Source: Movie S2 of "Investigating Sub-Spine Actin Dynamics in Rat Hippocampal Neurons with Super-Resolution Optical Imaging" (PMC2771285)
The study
The authors track single photo-activated actin molecules in living cells to measure how actin filaments move and turn over, mainly in dendritic spines of cultured rat hippocampal neurons.

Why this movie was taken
To validate the method in lamellipodia, where actin is well studied. A Xenopus melanophore (caption: melanocyte) expresses EosFP-actin. UV light converts a few molecules at a time to a red-emitting form; those in filaments appear as focused spots until they bleach or leave the filament, while free monomers blur out. Left, apparently the overall signal of activated molecules, with red lines for the trajectories of individual molecules; right, apparently the single-molecule images over time. No treatment is stated. Default imaging was 400 ms exposures every 2 s; the caption says playback is 80 times real time. No clock or scale bar is visible.

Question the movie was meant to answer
Do single actin molecules in the lamellipodium move, and if so in which direction, how far and where in the cell?

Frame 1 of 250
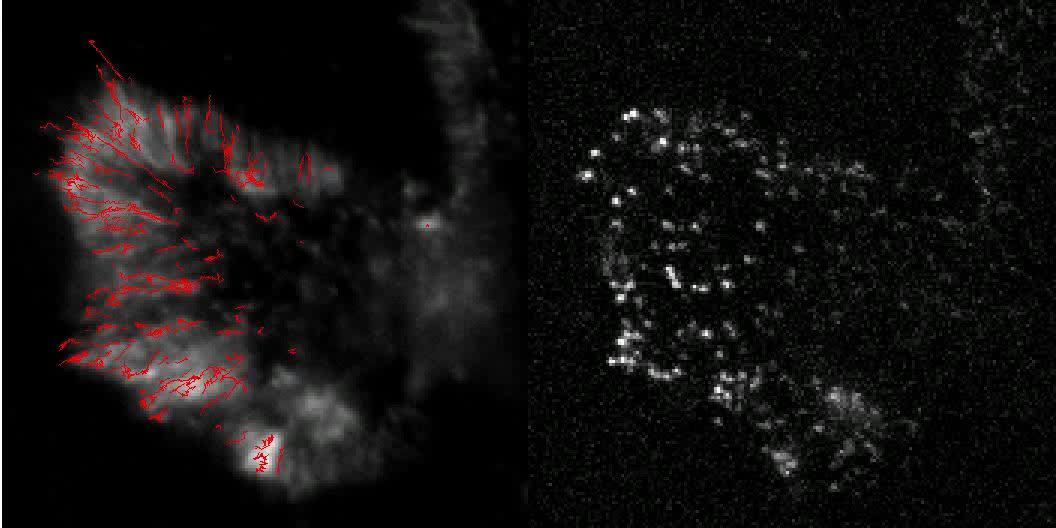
The melanophore has spread a broad lamellipodium, a thin sheet filled with branched actin that narrows back toward what is probably the cell body. In lamellipodia of other cells, filaments add monomers at barbed ends facing the membrane. Membrane resistance and myosin pulling then drive the network backward, while cofilin-type disassembly returns monomers to the front. An EosFP-actin molecule locked into a filament should therefore ride with the network, and its path reports filament movement; its disappearance could mean either depolymerization or bleaching.

At this moment, filament-bound actin is concentrated in the curved rim, where the summed signal forms a band with faint radial streaks, and is sparse in the interior behind it. The photoactivated molecules appear as separate sharp spots, many near the free edge and others scattered through the sheet, so filaments are being sampled at many depths. A hazier patch on the lower flank may hold overlapping molecules in dense actin.

The overlaid trajectories, apparently compiled from the whole recording, run mostly perpendicular to the nearest edge and fan out with its curvature, as radial flow would predict. In the dense patch on the lower flank they are short and tangled, suggesting less directed motion. A still frame cannot show whether molecules travel inward or outward; the following frames must.

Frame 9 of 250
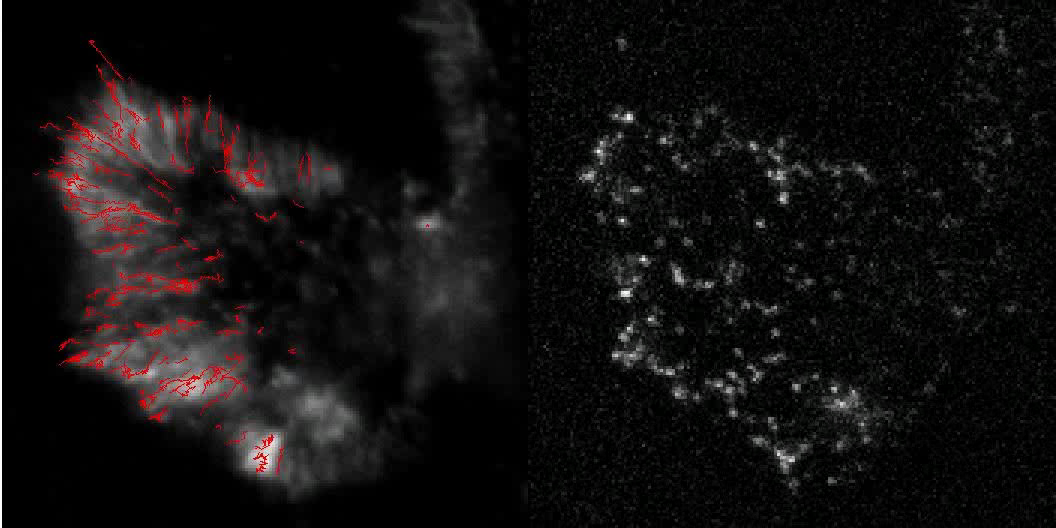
The lamellipodium is already carrying its actin inward, by an amount too small to see in one molecule but shared by most of them. Over these eight frames (about 16 s at the default rate), EosFP-actin molecules along the left and lower left margins mostly shift toward the interior by roughly half a spot width. Motion at the upper edge is less clear, because the whole image also appears to shift slightly that way and would hide inward flow there.

Many filament-bound molecules persist through the interval. The number of bright spots falls by almost half in frames 4-5 and then recovers, with some blurring between, so a brief focus shift explains the dimming better than a wave of filament release. Bleaching and fresh photoactivation may still contribute.

An elongated cluster in the interior fades and returns, edging slightly inward, and a streak perpendicular to the upper edge persists, perhaps a small bundle embedded in the network.

Beyond the upper corner of the sheet, a faint molecule appears by frame 5 and stays put, at the outer end of the longest trajectory. It probably sits in a thin protrusion such as a filopodium. If that track is its own, its later travel must be inward.

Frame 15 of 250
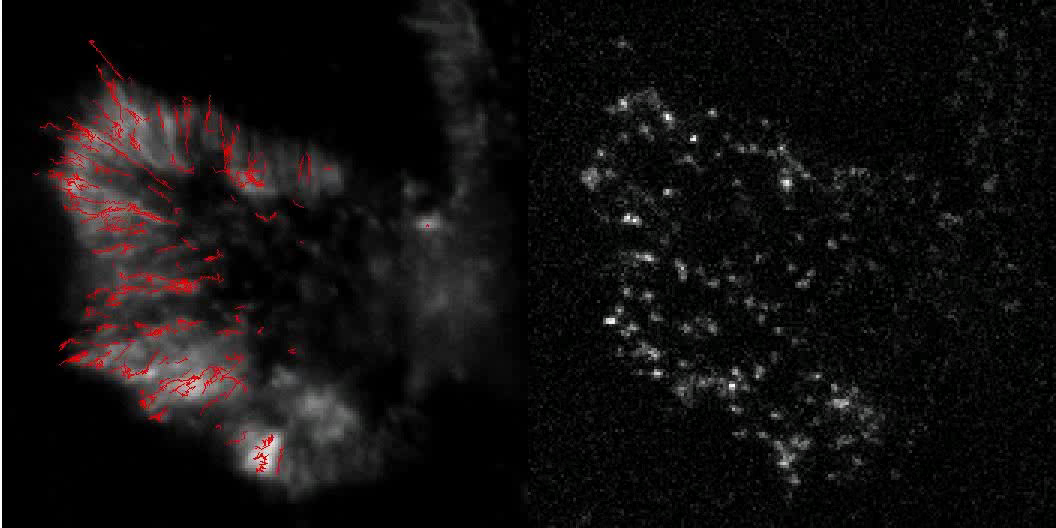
Retrograde flow goes on at a pace that only slightly displaces each molecule in so short a time. Over about 12 s at the default rate, many EosFP-actin molecules stay filament-bound, and those along the left, lower left and lower flank margins shift inward together by around half a spot width. Agreement among so many separate molecules is better evidence for a moving network than any one of these small steps. A molecule just inside the lower rim is one of them.

A bright spot at the leftmost rim, perhaps more than one molecule, moves less and dims in frame 15. Along the upper edge, a radial streak's brightest point lies slightly farther inward by frame 15, which could be transport or unequal bleaching among overlapping molecules.

In frame 13 a new spot appears closer to the lower rim than the creeping molecule. It may be a freshly converted molecule already in a filament or a converted monomer newly added near the membrane.

The molecule beyond the upper corner has barely moved, so its presumed inward journey remains unconfirmed.

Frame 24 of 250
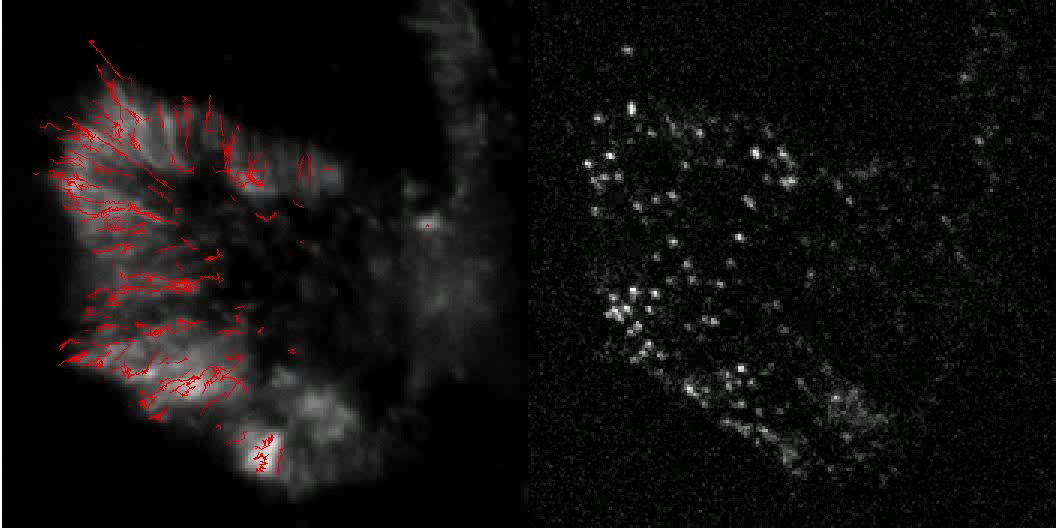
Retrograde flow now extends from the lamellipodium into what is probably a filopodium beyond it. Over about 18 s at the default rate, the EosFP-actin molecule beyond the upper corner shifts by almost one spot width toward the sheet, mostly after frame 18. Its direction matches the long track that begins there, supporting inward travel by a filament-bound molecule, probably in a filopodium's bundle; a longer path is needed to be sure.

At the lower left rim, two persistent bright spots move inward by well over half a spot width. Their near-parallel shift suggests they ride in one connected network, though the outer spot breaks into several by frame 24 and may include newly converted molecules.

The elongated interior cluster flickers but travels inward by about one spot width, the same pace as the rim, so the fast-moving network reaches well back from the edge. Deeper still, molecules nearer the cell centre hardly advance, which suggests that the flow slows there. Along the rim, many spots are replaced before they can be followed far.

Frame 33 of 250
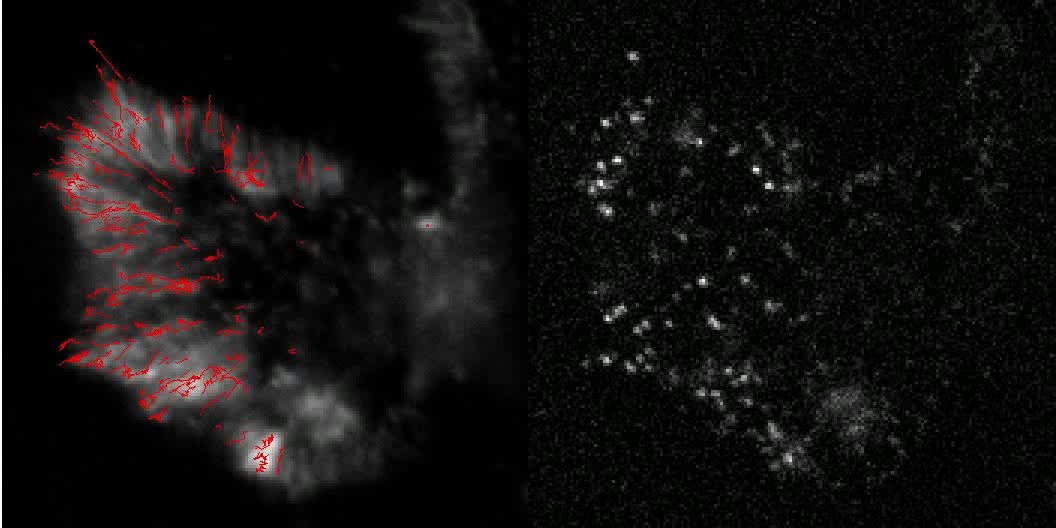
Retrograde flow is now plain in the leftmost lamellipodium, where several EosFP-actin molecules move inward together. Over about 18 s at the default rate, the molecule beyond the upper corner advances steadily by almost another spot width toward the sheet, staying on the long track. That track therefore runs inward from its outer end. Just inside the nearby rim, three spots also shift inward by close to one spot width. Motion shared by separate spots fits one connected filament network, probably displaced by polymerization at the membrane and possibly myosin pulling, better than independent diffusion.

The interior cluster seen earlier, now a compact bright spot, moves inward by a full spot width, while a spot lying deeper barely shifts before fading. The boundary between fast and slow actin therefore seems to lie well back from the edge.

New spots meanwhile appear at the lower left rim, outside older ones. They could be freshly assembled actin or converted molecules already in filaments. Bleaching and filament release remain indistinguishable where spots vanish.

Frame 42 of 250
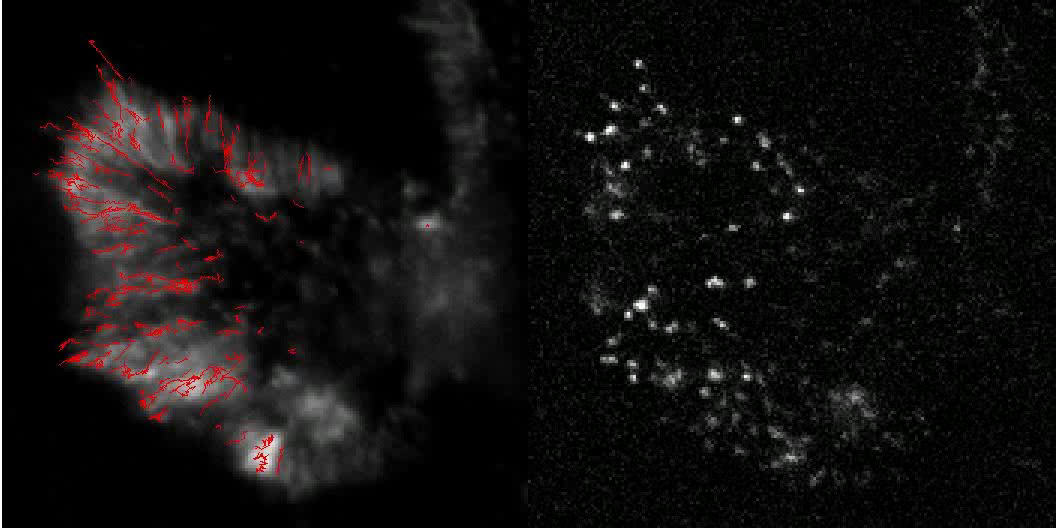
The actin network keeps flowing inward, and its direction now visibly turns with the curve of the edge. Over about 18 s at the default rate, EosFP-actin near the upper corner moves diagonally inward, while spots along the leftmost rim move more directly toward the interior, each by nearly one spot width. This confirms the converging flow that the track fan suggested.

The molecule beyond the upper corner advances at a similar pace, and by frame 37 a second spot appears ahead of it, nearer the sheet on almost the same line, also edging inward. Two molecules on one path strengthen the case for a filopodial bundle. If the outer spot is the same molecule since frame 5, its filament segment has survived for over a minute.

In the middle of the sheet, one molecule moves about a spot width inward and its spot becomes double, probably as another activates beside it. A nearby elongated spot moves somewhat less, so interior flow seems uneven. The sudden bright spot near the lower left rim may be several newly converted molecules.

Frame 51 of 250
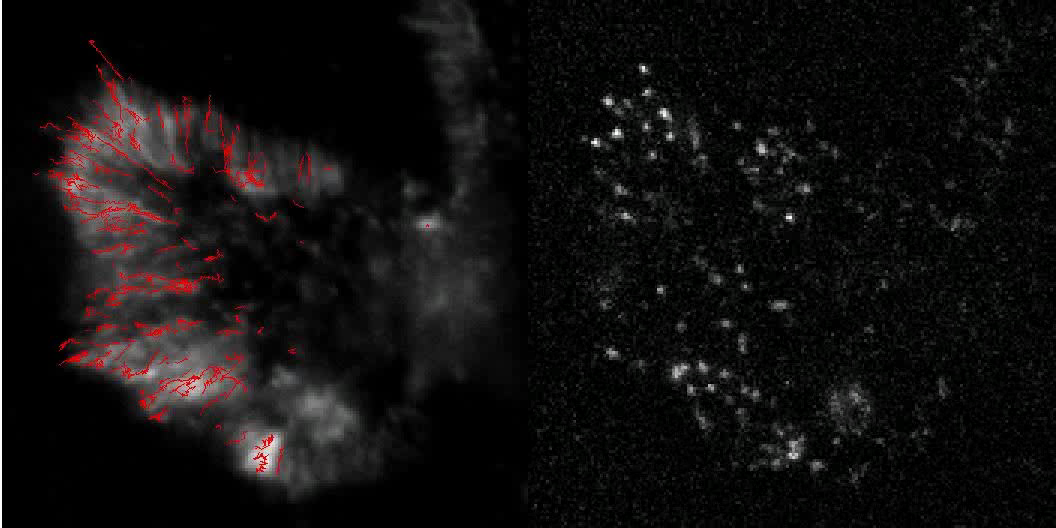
The actin sheet is being drawn inward from every side of the lamellipodium at once. Over about 18 s at the default rate, EosFP-actin molecules behind the upper edge continue almost straight inward by roughly three quarters of a spot width, as they have since the first minute. Spots at the leftmost rim travel a similar distance toward the interior, as does the molecule beyond the upper corner, and those on the lower flank move inward from the opposite side. Local direction follows the nearest membrane, as expected if assembly there feeds the flow.

Deeper in, a bright molecule at the inner end of the upper band stays bound but hardly shifts. The network there is probably slower, as in the lamella behind the lamellipodium of other cells, where new adhesions trigger the change from fast to slow flow (PMC2535565).

The bright lower left spot dims abruptly after frame 43, consistent with several molecules bleaching or leaving their filaments. A cluster on the lower flank brightens by frame 47, edges inward, then dims by frame 51.

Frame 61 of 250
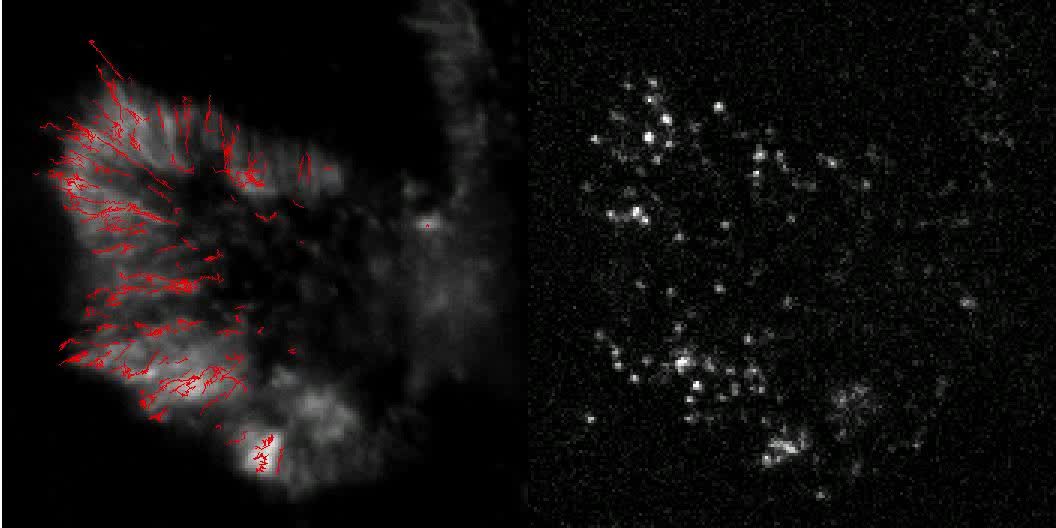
Retrograde flow continues at a pace that depends on depth: the margin keeps moving while an inner site barely does. Over about 20 s at the default rate, the EosFP-actin molecule beyond the upper corner reaches the edge of the sheet at its usual pace. By frame 55 its spot becomes double along the line of travel, and after frame 58 only the inner spot remains, so its apparent final leap inward is probably a handover to a neighbour. If the earlier spot was one molecule, its filament carried it inward for over 100 s. Spots at the leftmost rim and on the lower flank also move steadily inward.

Deeper in, a persistent elongated spot hardly moves until frame 59, and the bright molecule inside the upper band dims after frame 53 without moving away. This supports slow or anchored inner actin, perhaps held by adhesions.

Along the middle of the left margin, sharp spots have become few and a diffuse haze remains, perhaps from a margin lifted out of focus or from diffusing monomers.

By frame 61 a new spot lies outside the older ones at the leftmost rim, fitting assembly near the membrane or conversion of existing filament subunits. In the bright lower patch, several molecules creep inward at about half the marginal speed, so it flows slowly while its spots turn over.

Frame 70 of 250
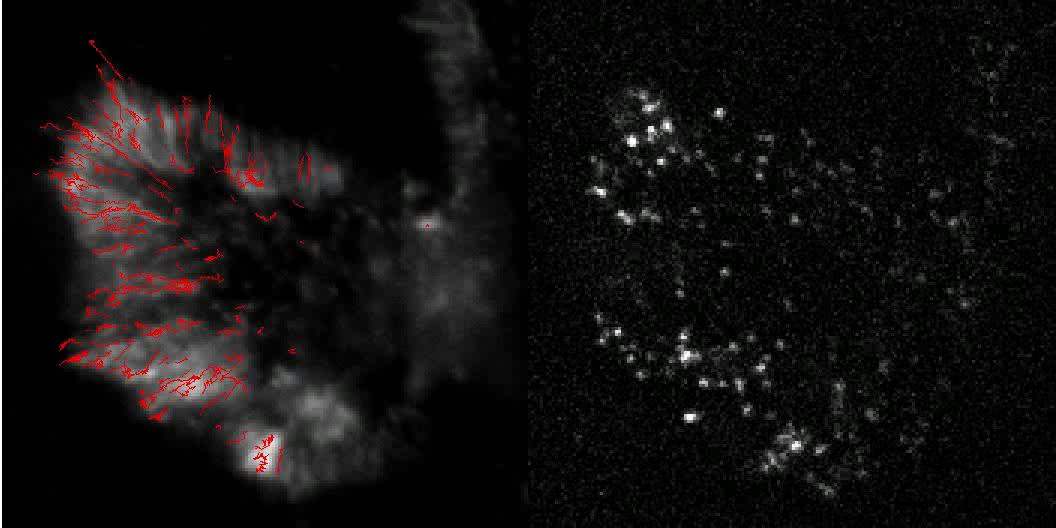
The lamellipodium's actin network is still flowing inward, but faster near its margin than deep inside. Over about 18 s at the default rate, EosFP-actin molecules just behind the leftmost rim move together toward the interior by about two image pixels, and two spots at the lower left rim keep pace on their own inward diagonal. A molecule behind the upper edge moves straight inward more slowly, by one to one and a half pixels.

In the middle of the sheet, a small group of molecules, mostly first seen by frame 63, drifts inward together by only about one pixel before fading. Their shared slow motion points to a slower network rather than one anchored molecule, perhaps from drag by adhesions. A neighbouring spot moves about one pixel through frame 69; its apparent jump at frame 70 may be a different molecule.

Near the upper corner, spots brighten amid haze by frame 70, perhaps newly converted filament subunits with diffusing monomers around them. The former filopodial molecule can no longer be singled out there.

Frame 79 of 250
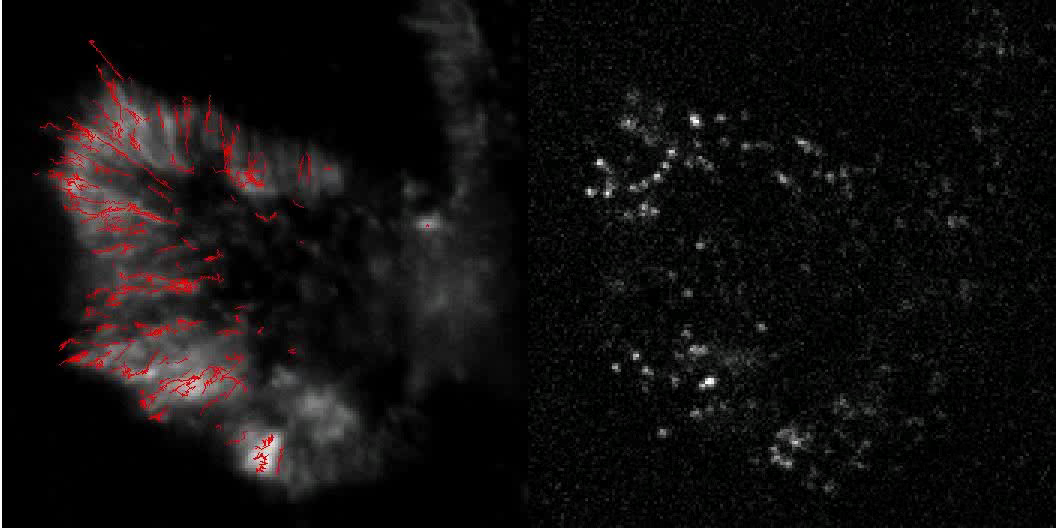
Retrograde flow persists with little change in pattern, and its fast zone proves to be broad. Over about 18 s at the default rate, an EosFP-actin molecule roughly halfway through the left of the sheet moves straight inward by about two thirds of a spot width, matching a spot at the leftmost rim. Spots behind the upper edge keep a similar pace. The network therefore seems to move almost as one body from the rim to this depth, with the slow actin lying farther in, rather than slowing gradually from the edge.

Near the leftmost rim, two spots appear by frames 73 and 75, the later one outside an older molecule, and both then creep inward, so they behave as filament-bound actin from the start.

Inside the upper corner, a chain of spots lies across the flow by frame 75 and lasts through frame 79. It could be a transverse arc of bundled actin or chance alignment. Meanwhile the bright corner cluster dims, and a lower left molecule vanishes between frames 76 and 77, through bleaching or filament release.

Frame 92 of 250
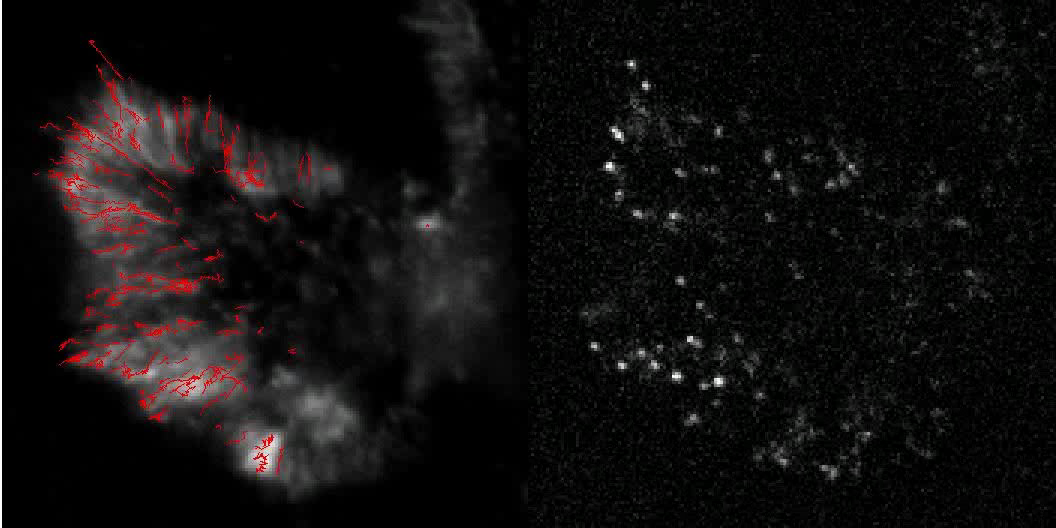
Flow continues around the curved margin and well back into the sheet. Over about 26 s at the default rate, a mid-sheet EosFP-actin molecule drifts inward by more than one spot width, mostly from frame 81 onward. Molecules closer to the leftmost rim move about as far, and a neighbouring pair behind the upper edge moves straight inward by a similar amount. Such equal motion over a range of depths again fits one broad, connected network, while molecules beyond it, nearer the cell centre, hardly move.

The brighter molecule of that pair disappears between frames 90 and 92 while its companion remains, so bleaching or filament release is likelier than a focus change.

On the lower flank, one bright spot moves toward the interior parallel to the leftmost flow, while another moves away from the lower edge. The network may be converging or shearing there, though turnover within clusters could mimic this.

The chain near the upper corner largely breaks up by frame 81, weakening the transverse-arc suggestion. At the corner itself, a molecule creeps inward from frame 85, and another appears outside it by frame 92, so filament-bound actin is sampled there again.

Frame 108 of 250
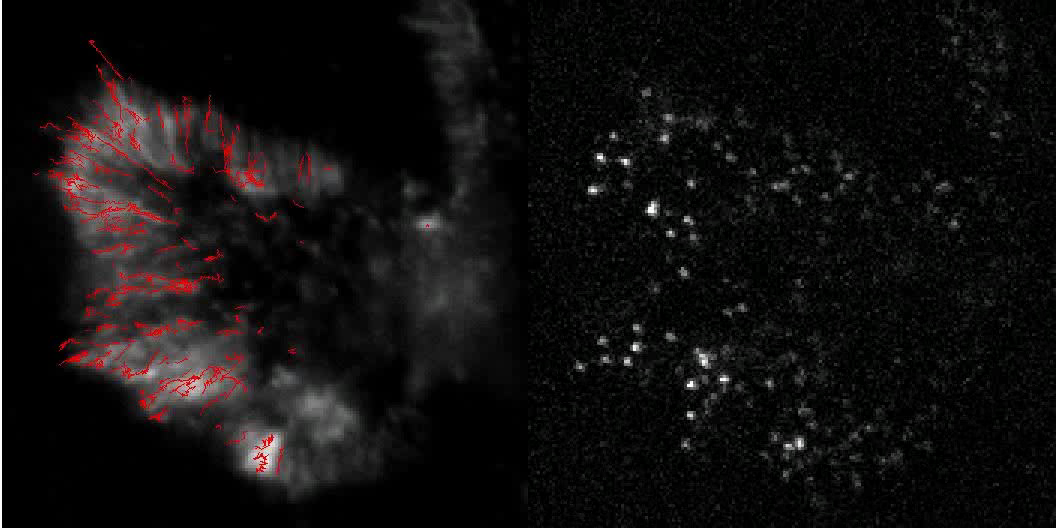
The leftmost actin network is moving inward as one connected sheet. Over about 32 s at the default rate, a bright EosFP-actin molecule behind the rim and another deeper in each advance by roughly three to four image pixels. Two neighbours of the deeper one keep their spacing with it from frame 100, as subunits of linked filaments would.

A molecule nearer the cell centre shifts by only one or two pixels from frame 97 to 108, and mostly sideways. Flow probably slows or turns at that depth, although one molecule cannot separate depth from local anchoring.

At the leftmost rim and the lower left tip, spots appear outside older ones by frames 100 and 103, then creep inward by about one pixel, fitting filament actin near the membrane entering the flow.

Many molecules dim around frame 95, but at least two return at nearly the same positions by frame 97. For these, blinking or defocus is likelier than filament release, so brief disappearance alone cannot measure turnover.

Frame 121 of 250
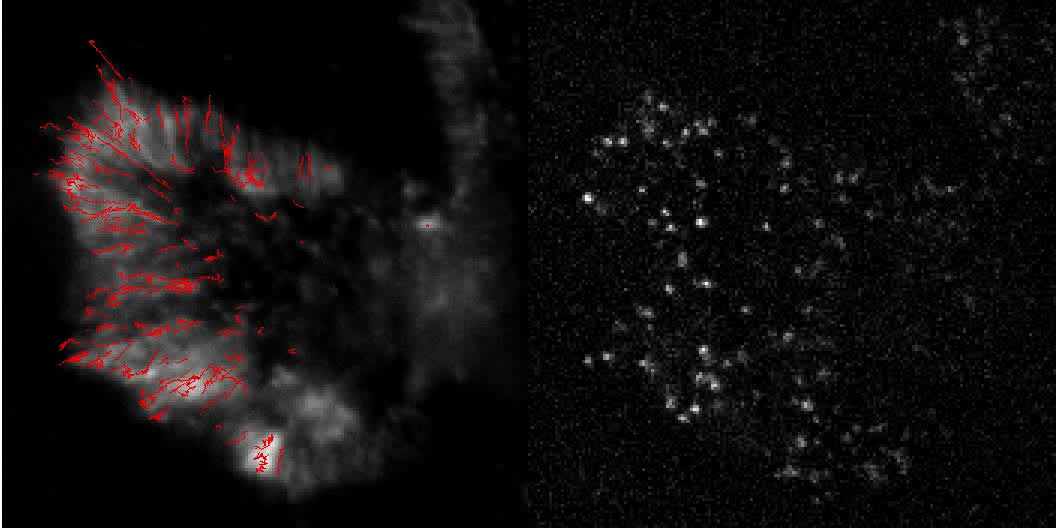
The lamellipodium's actin keeps flowing inward, but now shows signs of piling up as it goes deeper. Midway through the left side, from frame 110 to 121 (about 22 s at the default rate), the outer of two EosFP-actin molecules advances by roughly three to four image pixels, while the one ahead of it moves only one or two, so their spacing shrinks. This refines the last note's connected sheet: the network is linked but deformable, slowing inward perhaps because adhesions or denser actin resist it. One pair cannot exclude movement in separate filament layers.

Farther in behind the upper edge, a molecule that lights up abruptly at frame 112 creeps inward by only about one or two pixels, again fitting slower deep flow.

At the leftmost rim, a bright spot appears by frame 115 outside an older one and moves inward by about one to two pixels, as filament-bound actin should. At the lower left, two molecules drift inward side by side until frame 119 and are gone by frame 121, through bleaching or filament release.

